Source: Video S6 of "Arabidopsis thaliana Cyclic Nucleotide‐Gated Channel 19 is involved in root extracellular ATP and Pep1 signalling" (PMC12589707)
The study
The authors treat Arabidopsis thaliana roots with damage signals, extracellular ATP or the immune peptide Pep1, and compare cytosolic free calcium in wild type (Col-0) and in cngc19-1, a T-DNA insertion loss-of-function mutant of the channel-subunit gene CNGC19.

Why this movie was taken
It shows one representative cngc19-1 root given Pep1; companion movies show a Col-0 root given Pep1 and roots of both genotypes given control solution. The root expresses cytosolic GCaMP3 (green, an intensity-based reporter, brighter when calcium rises). Single panel of the root tip region. One image every 5 s for 300 s (61 frames); clock at top right. At 50 s, 1 µl of Pep1 was added directly to the root tip (1 µM in the figure legend; the video legend prints 1 M, probably a lost µ). Scale bar 250 µm.

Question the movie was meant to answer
Does cytosolic calcium in a cngc19-1 root change after Pep1 is added and, if so, when, where and how strongly?

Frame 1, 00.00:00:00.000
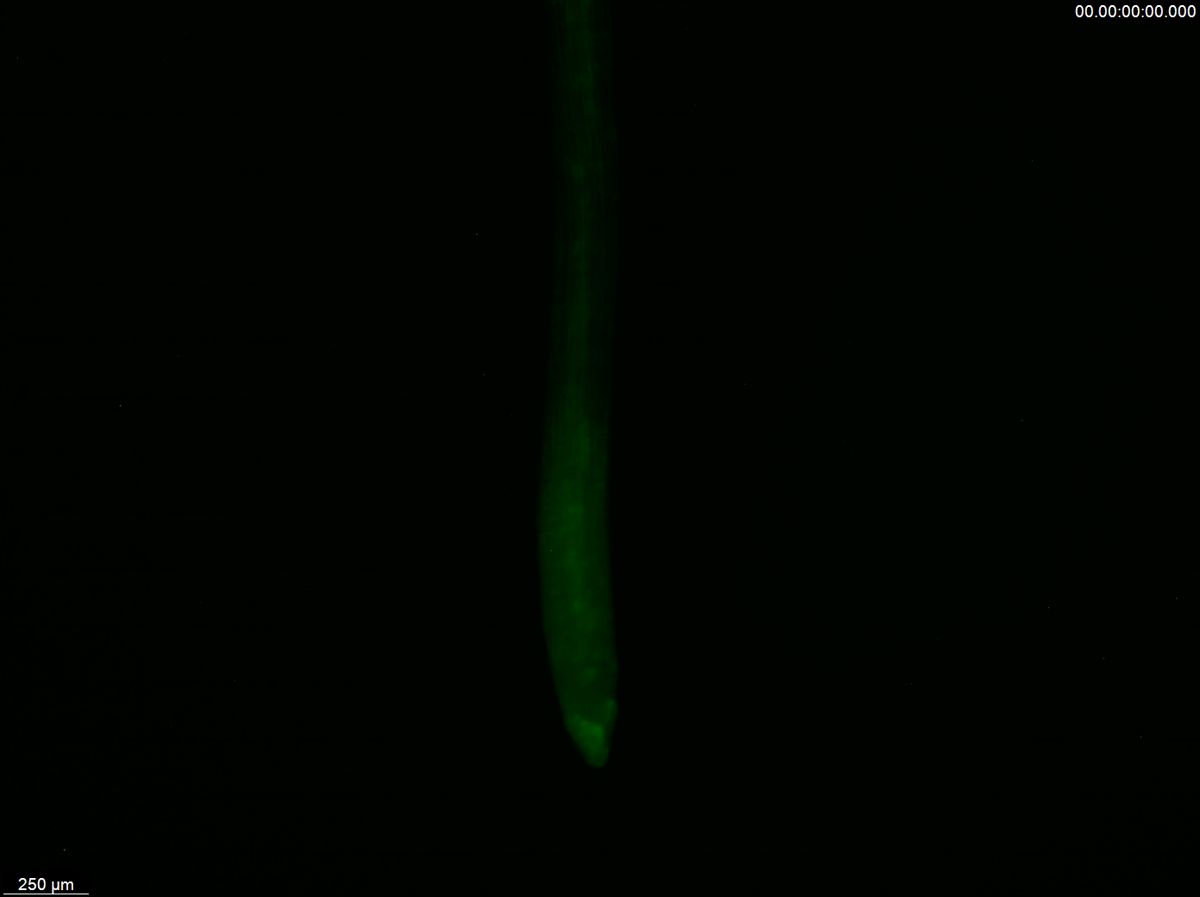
The root is at rest, 50 s before Pep1 is added, with cytosolic calcium presumably held low by pumps and exchangers that export it to the apoplast, vacuole and ER. GCaMP3 is dim throughout and shows no travelling front or flaring cell, though one frame cannot exclude slow fluctuations.

The signal is strongest in a patch of the root cap at the very tip, moderate through the meristem behind it, and faint in the older, elongating root. Because GCaMP3 is an intensity reporter, this pattern need not be a calcium gradient: small meristem cells are packed with cytoplasm, whereas a large vacuole squeezes the cytosol of elongating cells into a thin layer. Reporter expression and tissue thickness probably contribute too. Each region's own baseline is therefore the fair comparison.

In other work, damaged cells cleave PROPEP1 to release Pep1, which neighbouring cells detect through the receptor kinases PEPR1 and PEPR2 with the co-receptor BAK1. Calcium channels then open, and the cytosolic rise helps activate defence. CNGC19 is a candidate subunit of such a plasma-membrane channel. This root lacks its function, so the experiment asks how much of the Pep1 response remains, where it starts and whether it spreads.

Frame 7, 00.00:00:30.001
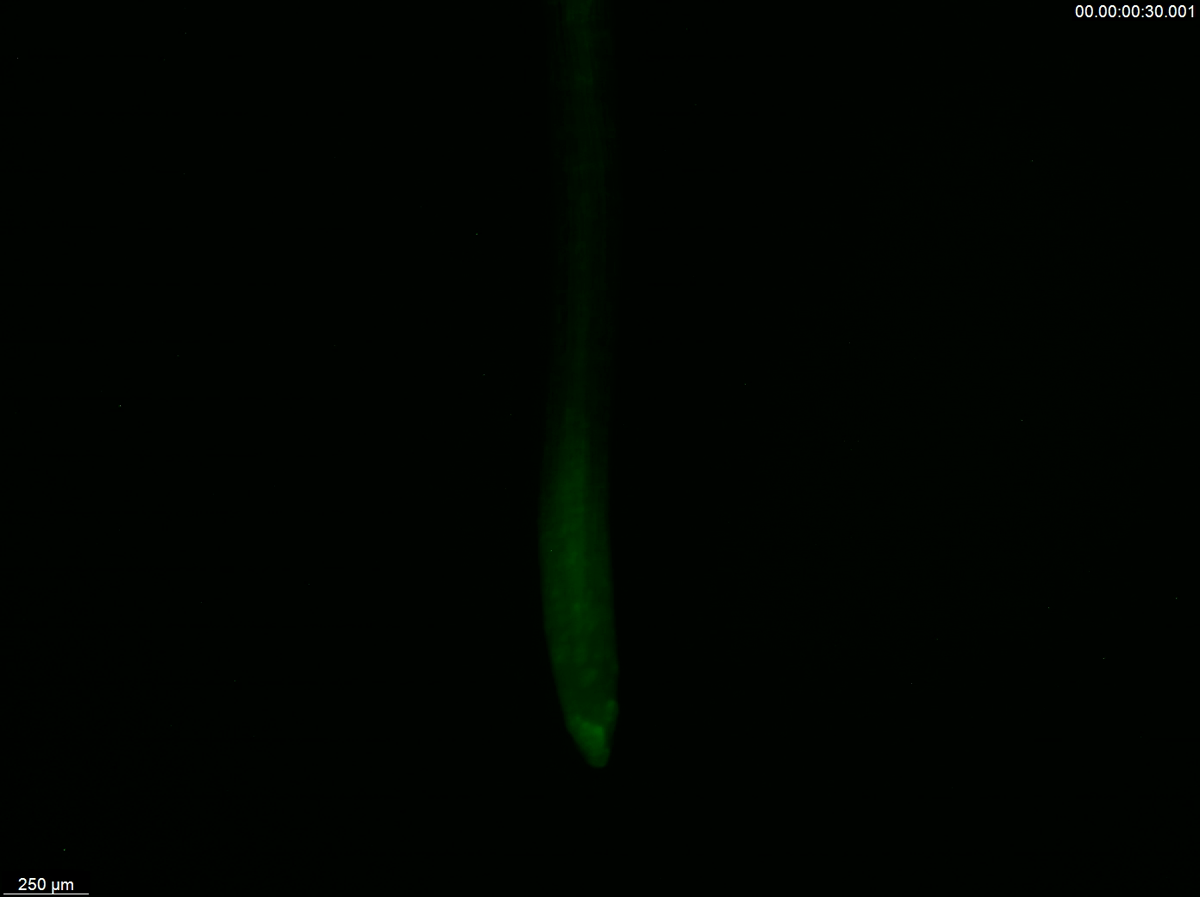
The tip stays at rest before Pep1 is added: no region flares and no front of GCaMP3 signal travels through it. The root cap patch and the meristem hold nearly steady, so calcium entry and export appear balanced there. This makes them a usable baseline for the tip, where the peptide will arrive first. It also weakens the earlier concern about slow fluctuations in the tip, at least over 30 s.

The older, elongating root is not steady. It loses roughly a third of its signal in 30 s, while its fine cell outlines blur. A real fall in cytosolic calcium, perhaps as the root recovers from being mounted, is possible. However, the loss of detail points at least partly to this region drifting out of focus, and bleaching could add to it, although the steady tip argues against much bleaching. GCaMP3 cannot separate these causes, so a later rise there should be judged against this sagging baseline. None of this tests CNGC19 yet, because no Pep1 has been given.

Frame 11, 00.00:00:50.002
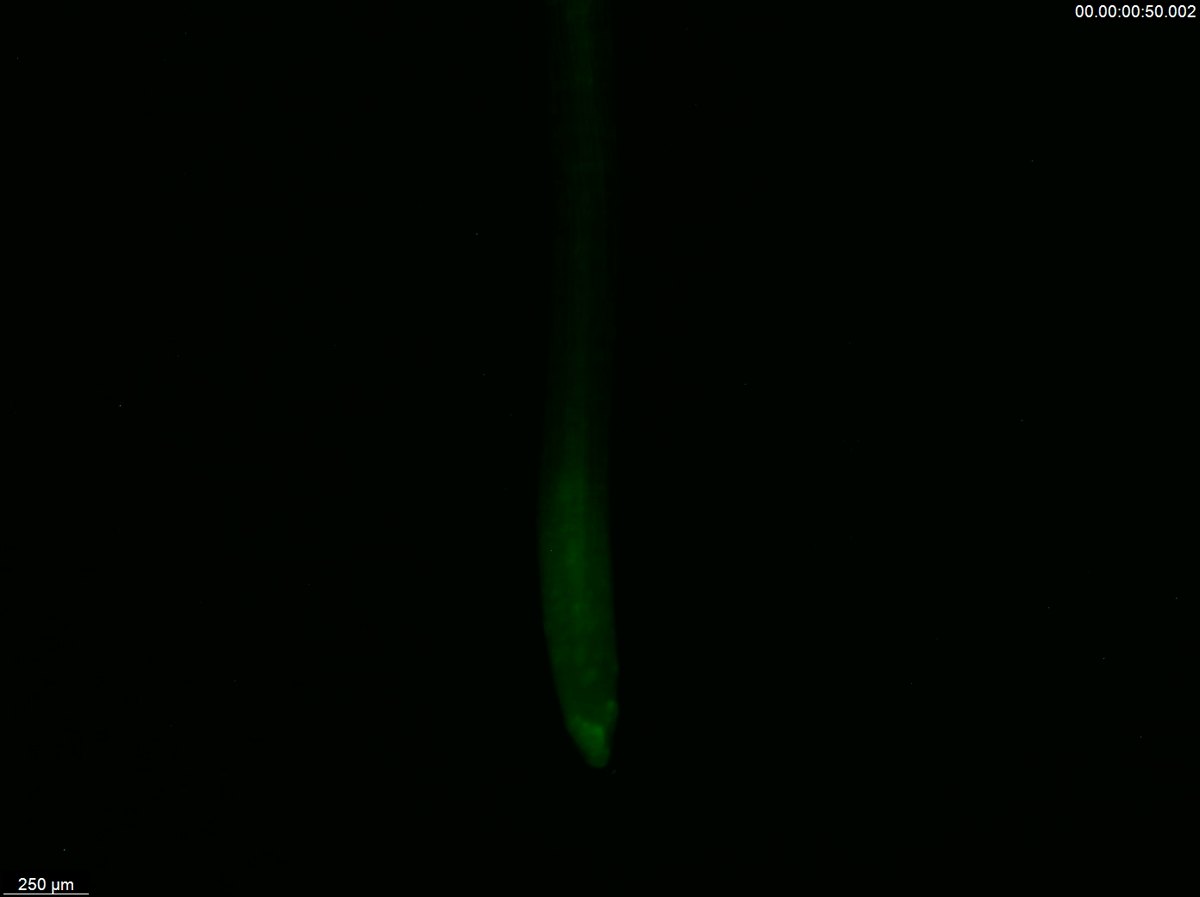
The root is still at its resting calcium level as Pep1 is delivered. The root cap and meristem keep nearly the same GCaMP3 signal they had 20 s earlier, and no cell flares. A small particle has appeared in the medium just beyond the cap, perhaps carried in by the added drop, but the frame cannot show whether the peptide has reached the root surface.

No response here says nothing yet about CNGC19. Pep1 must first diffuse through the wall to PEPR receptors, and receptor activation must then open channels. In other work on immune peptides, calcium typically rises only after a lag of tens of seconds or more.

The older, elongating root keeps dimming slightly, and the edge of the stronger signal there draws back toward the meristem. This began before the addition, so it is not a Pep1 effect; focus drift, bleaching or slow settling of calcium remain possible.

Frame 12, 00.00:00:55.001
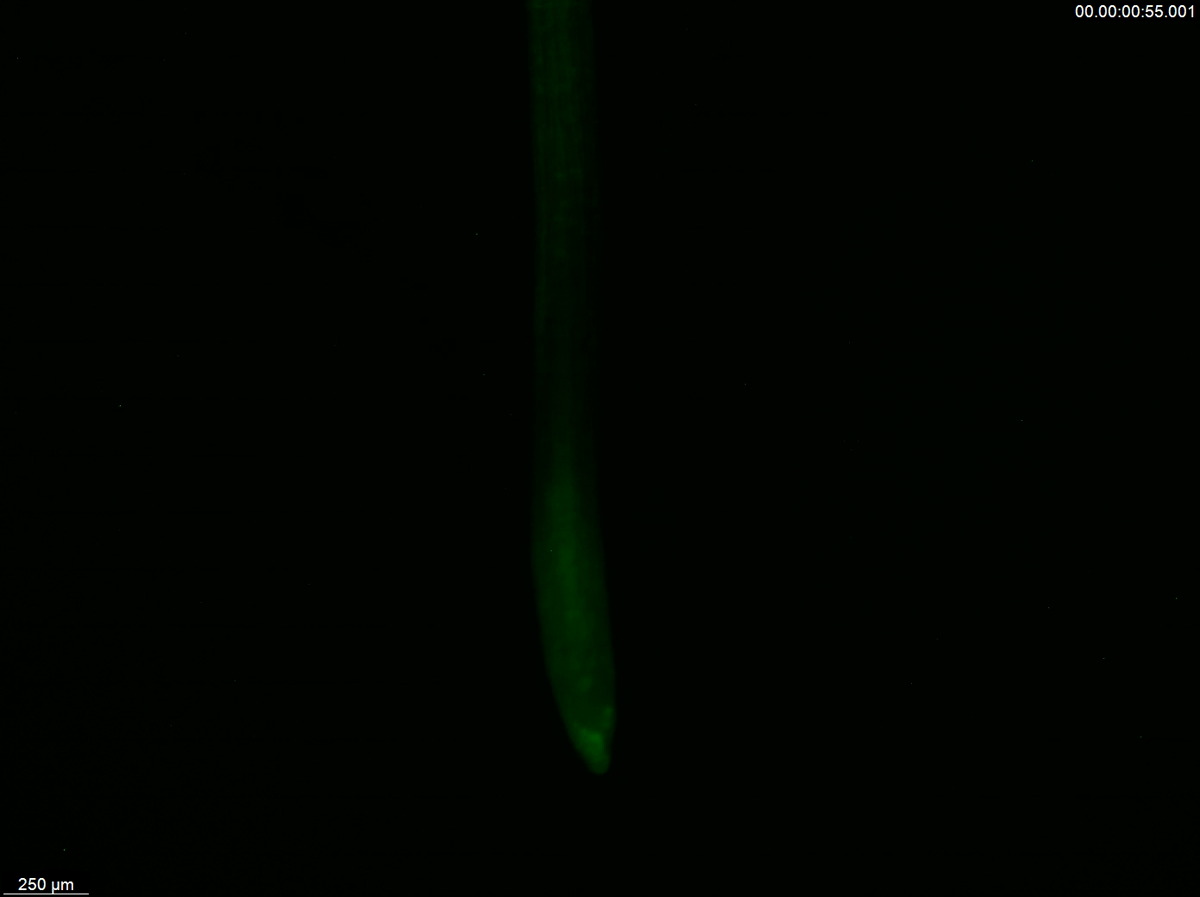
The root is displaced by the liquid arriving with Pep1, and within 5 s its oldest part in view may already be raising cytosolic calcium. GCaMP3 there roughly doubles, while the elongating root nearer the meristem gains nothing and the meristem loses 10 to 20%. The older part swings about 55 µm sideways and the tip slips about 25 µm along the root axis, so the root bends slightly. The particle beyond the cap is gone, consistent with fluid flow.

The meristem's drop coincides with this movement and needs no calcium change: a new focal plane or the added liquid would explain it. It resets the baseline there. The root cap keeps about its earlier brightness, with no flaring cell. In the older root, cell files and small spots become visible again, so refocusing must contribute to its gain. Touch may be mixed in as well, since applied solution alone gives a brief calcium rise in root tips in other work (PMC10286661). Five seconds is short for PEPR signalling, so neither this gain nor the silence at the cap can yet be assigned to Pep1 or to loss of CNGC19.

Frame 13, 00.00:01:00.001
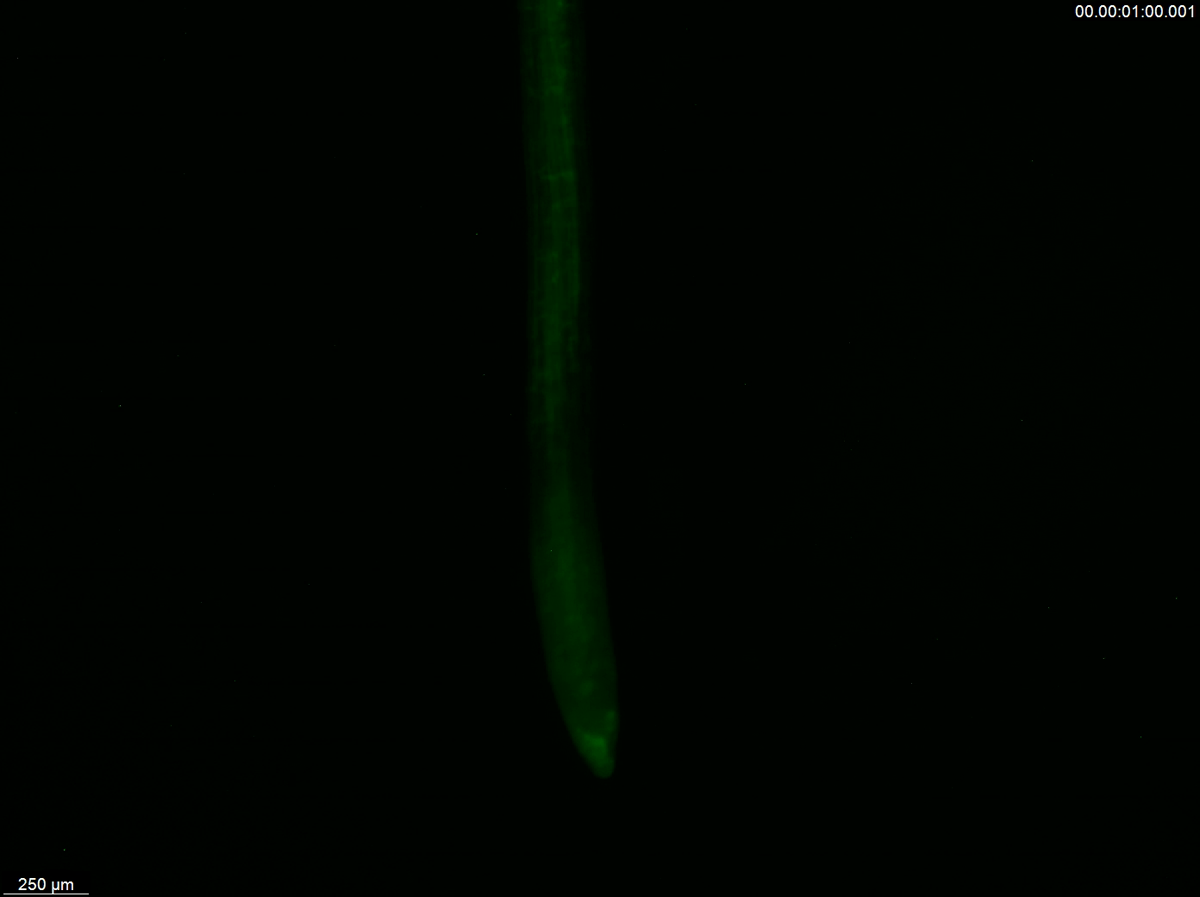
The elongating and older root probably raises its cytosolic calcium 10 s after Pep1 was added. GCaMP3 there reaches about three times its level just before the addition, from roughly 1.1 mm behind the tip to the oldest part in view. Even against the brighter start of the recording it is about doubled. No front is resolved within this stretch: it lights up within one or two frames, the oldest part first.

The older root is still swinging sideways, and its cell files and a cross-wall have sharpened, so refocusing adds to the gain. It is unlikely to be the whole cause. In the companion movies, a Col-0 root given Pep1 and a cngc19-1 root given dilute NaCl brighten in the same stretch at the same time, whereas control solution gave only a smaller step. The NaCl root shows that the rise does not need Pep1. Mechanically gated channels, or another response to the arriving liquid, could therefore supply it, and in this root it does not need CNGC19.

The meristem stays 10 to 25% below its earlier level, as it was after the displacement. The root cap shows no flare, so the tip, where the drop was placed, is not where the rise starts.

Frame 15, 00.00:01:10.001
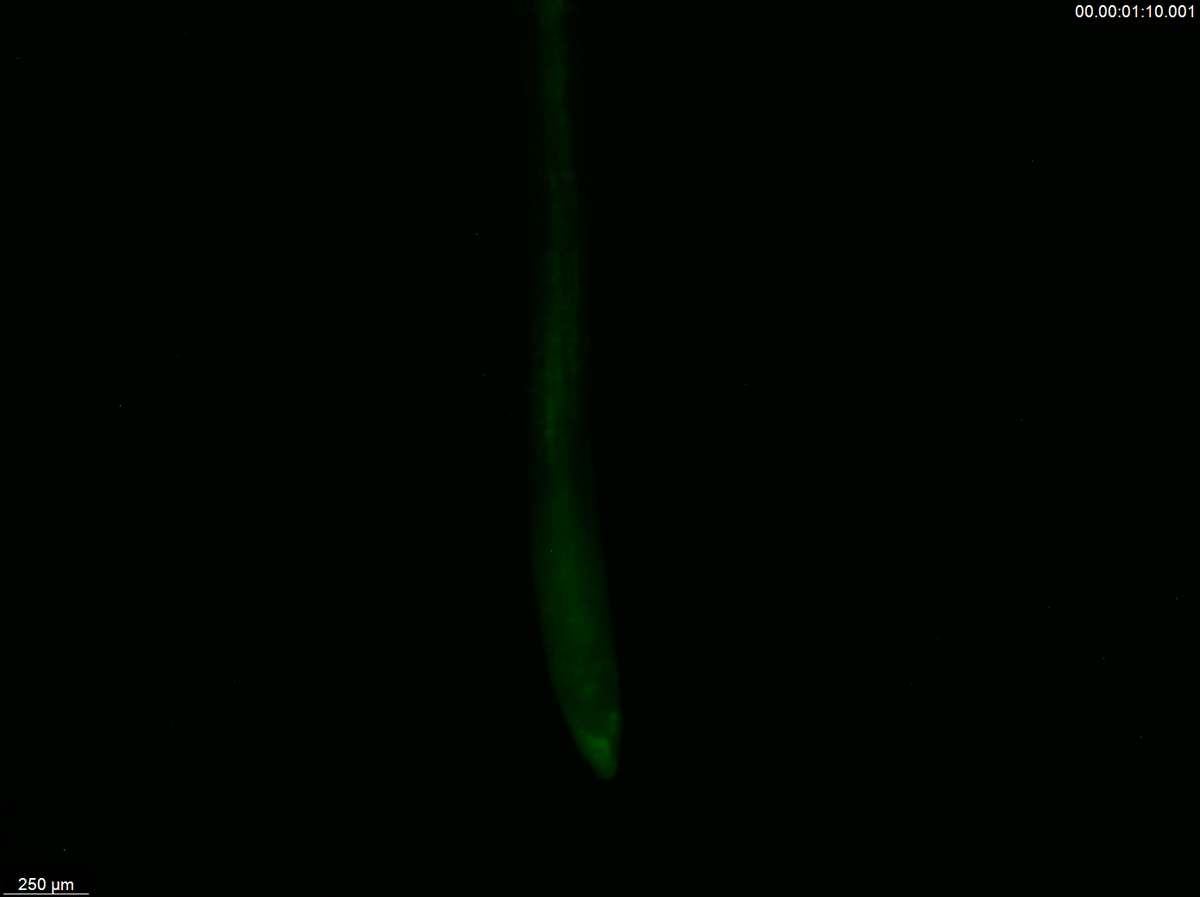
The older root is probably clearing its first calcium rise, 10 to 20 s after Pep1. GCaMP3 falls first and most in the part farthest from the tip, back almost to its level before addition, as expected if pumps and exchangers there now outpace entry. Elongating cells about 1.1 to 1.2 mm behind the tip keep their signal. The bright stretch therefore shrinks from its shootward end, leaving a band just behind the transition zone.

The cross-wall and cell files fade along with the signal, and the root is still shifting slightly, so tilt through focus could exaggerate the retreat. The Col-0 root given Pep1 and the cngc19-1 root given dilute NaCl show the same brief rise and the same shootward-first decay, which would be a strange coincidence for focus alone. A short rise of this kind fits a touch response, which in other work peaks within seconds of adding solution and precedes slower phases (PMC10286661).

The meristem remains below its level before addition and does not yet recover, and the root cap shows no flare. Any slower PEPR-driven rise in the tip may still be in its lag.

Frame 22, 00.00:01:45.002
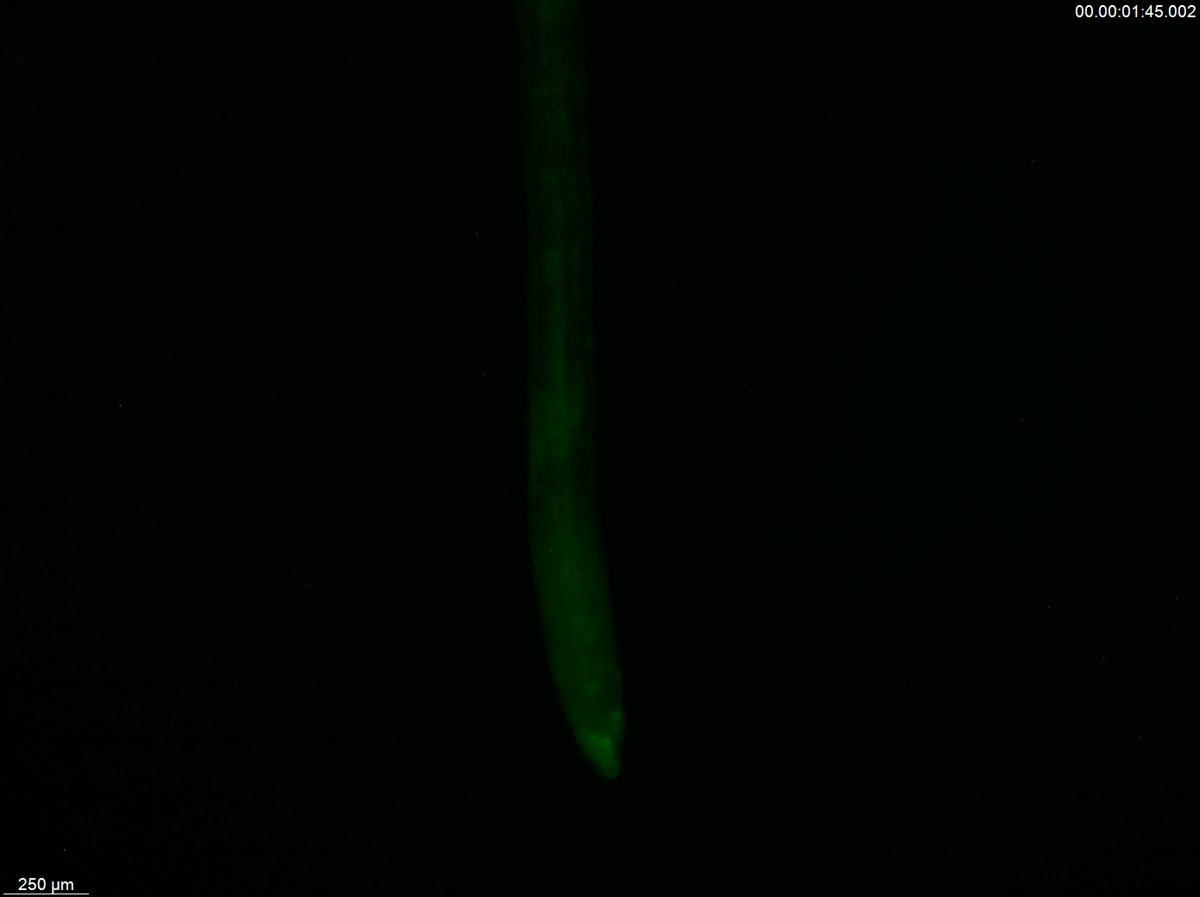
The elongating root is probably passing a calcium rise slowly toward its tip, while the older root begins a second, weaker rise. The GCaMP3 band left behind the transition zone narrows into a patch across the root and moves tipward, from about 1.2 mm to about 1.0 mm behind the tip, 20 to 55 s after Pep1. Its leading edge advances at roughly 7 µm/s as cells ahead brighten and cells behind fade. Such a slow front fits cell-to-cell relay, or neighbouring cells responding with staggered lags.

The older root falls to its lowest level near 1:20, then roughly doubles by 1:45, and its flanks fill in as if outer cells, probably epidermis and cortex, had joined the inner files. Root movement and refocusing could help reveal those layers. Still, the Col-0 root given Pep1 shows the same trough, second rise and advancing band, only stronger and nearer the tip. The cngc19-1 root given dilute NaCl shows them too, so this stage is probably calcium but cannot be credited to Pep1. In this root it does not need CNGC19.

The meristem remains about 5 to 15% below its level before addition but starts to recover, and the root cap patch is unchanged.

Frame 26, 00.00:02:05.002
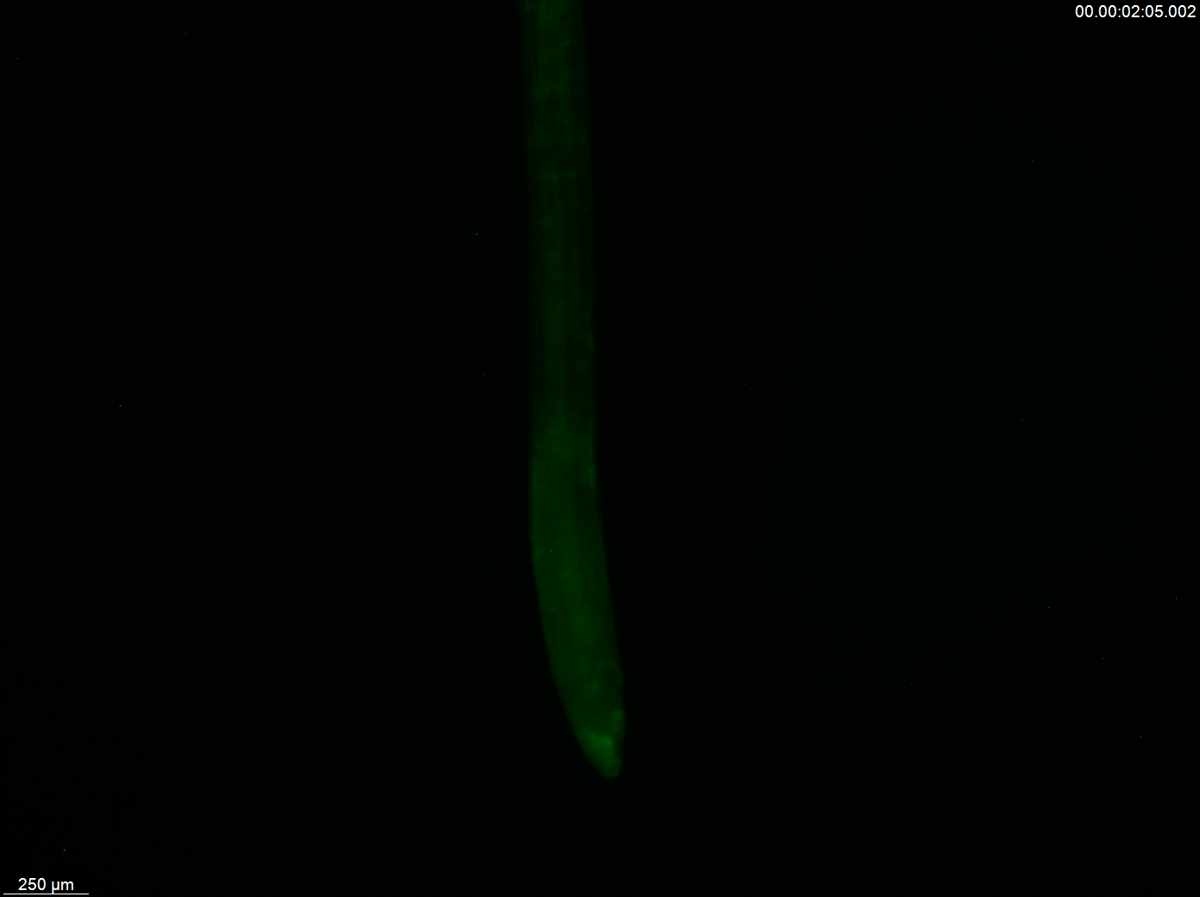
The cngc19-1 root keeps moving its weak calcium band toward the tip, 55 to 75 s after Pep1. The patch that stood about 1 mm behind the tip softens in its central files, while cells 0.75 to 0.95 mm behind the tip brighten. The advance continues at much the same slow pace, with entry exceeding export ahead of the band and export winning behind it.

At 0.9 mm the gain is larger in the flanks than in the centre, and by 2:05 a few cells along one edge stand out. Outer cells, probably epidermis and perhaps cortex, therefore carry most of the rise here, as expected if cells at the surface meet the added solution first. The edge also becomes crisper, so a focal plane moving toward the outer layers may exaggerate the flanks. It would not easily produce a band that keeps advancing along the root.

The older root reaches the top of its second, weaker rise. The upper meristem begins to climb back to its level before addition, while the root cap patch merely sharpens without a clear gain. The band resembles that in the Col-0 root given Pep1, but it is weaker and reaches each level of the tip later.

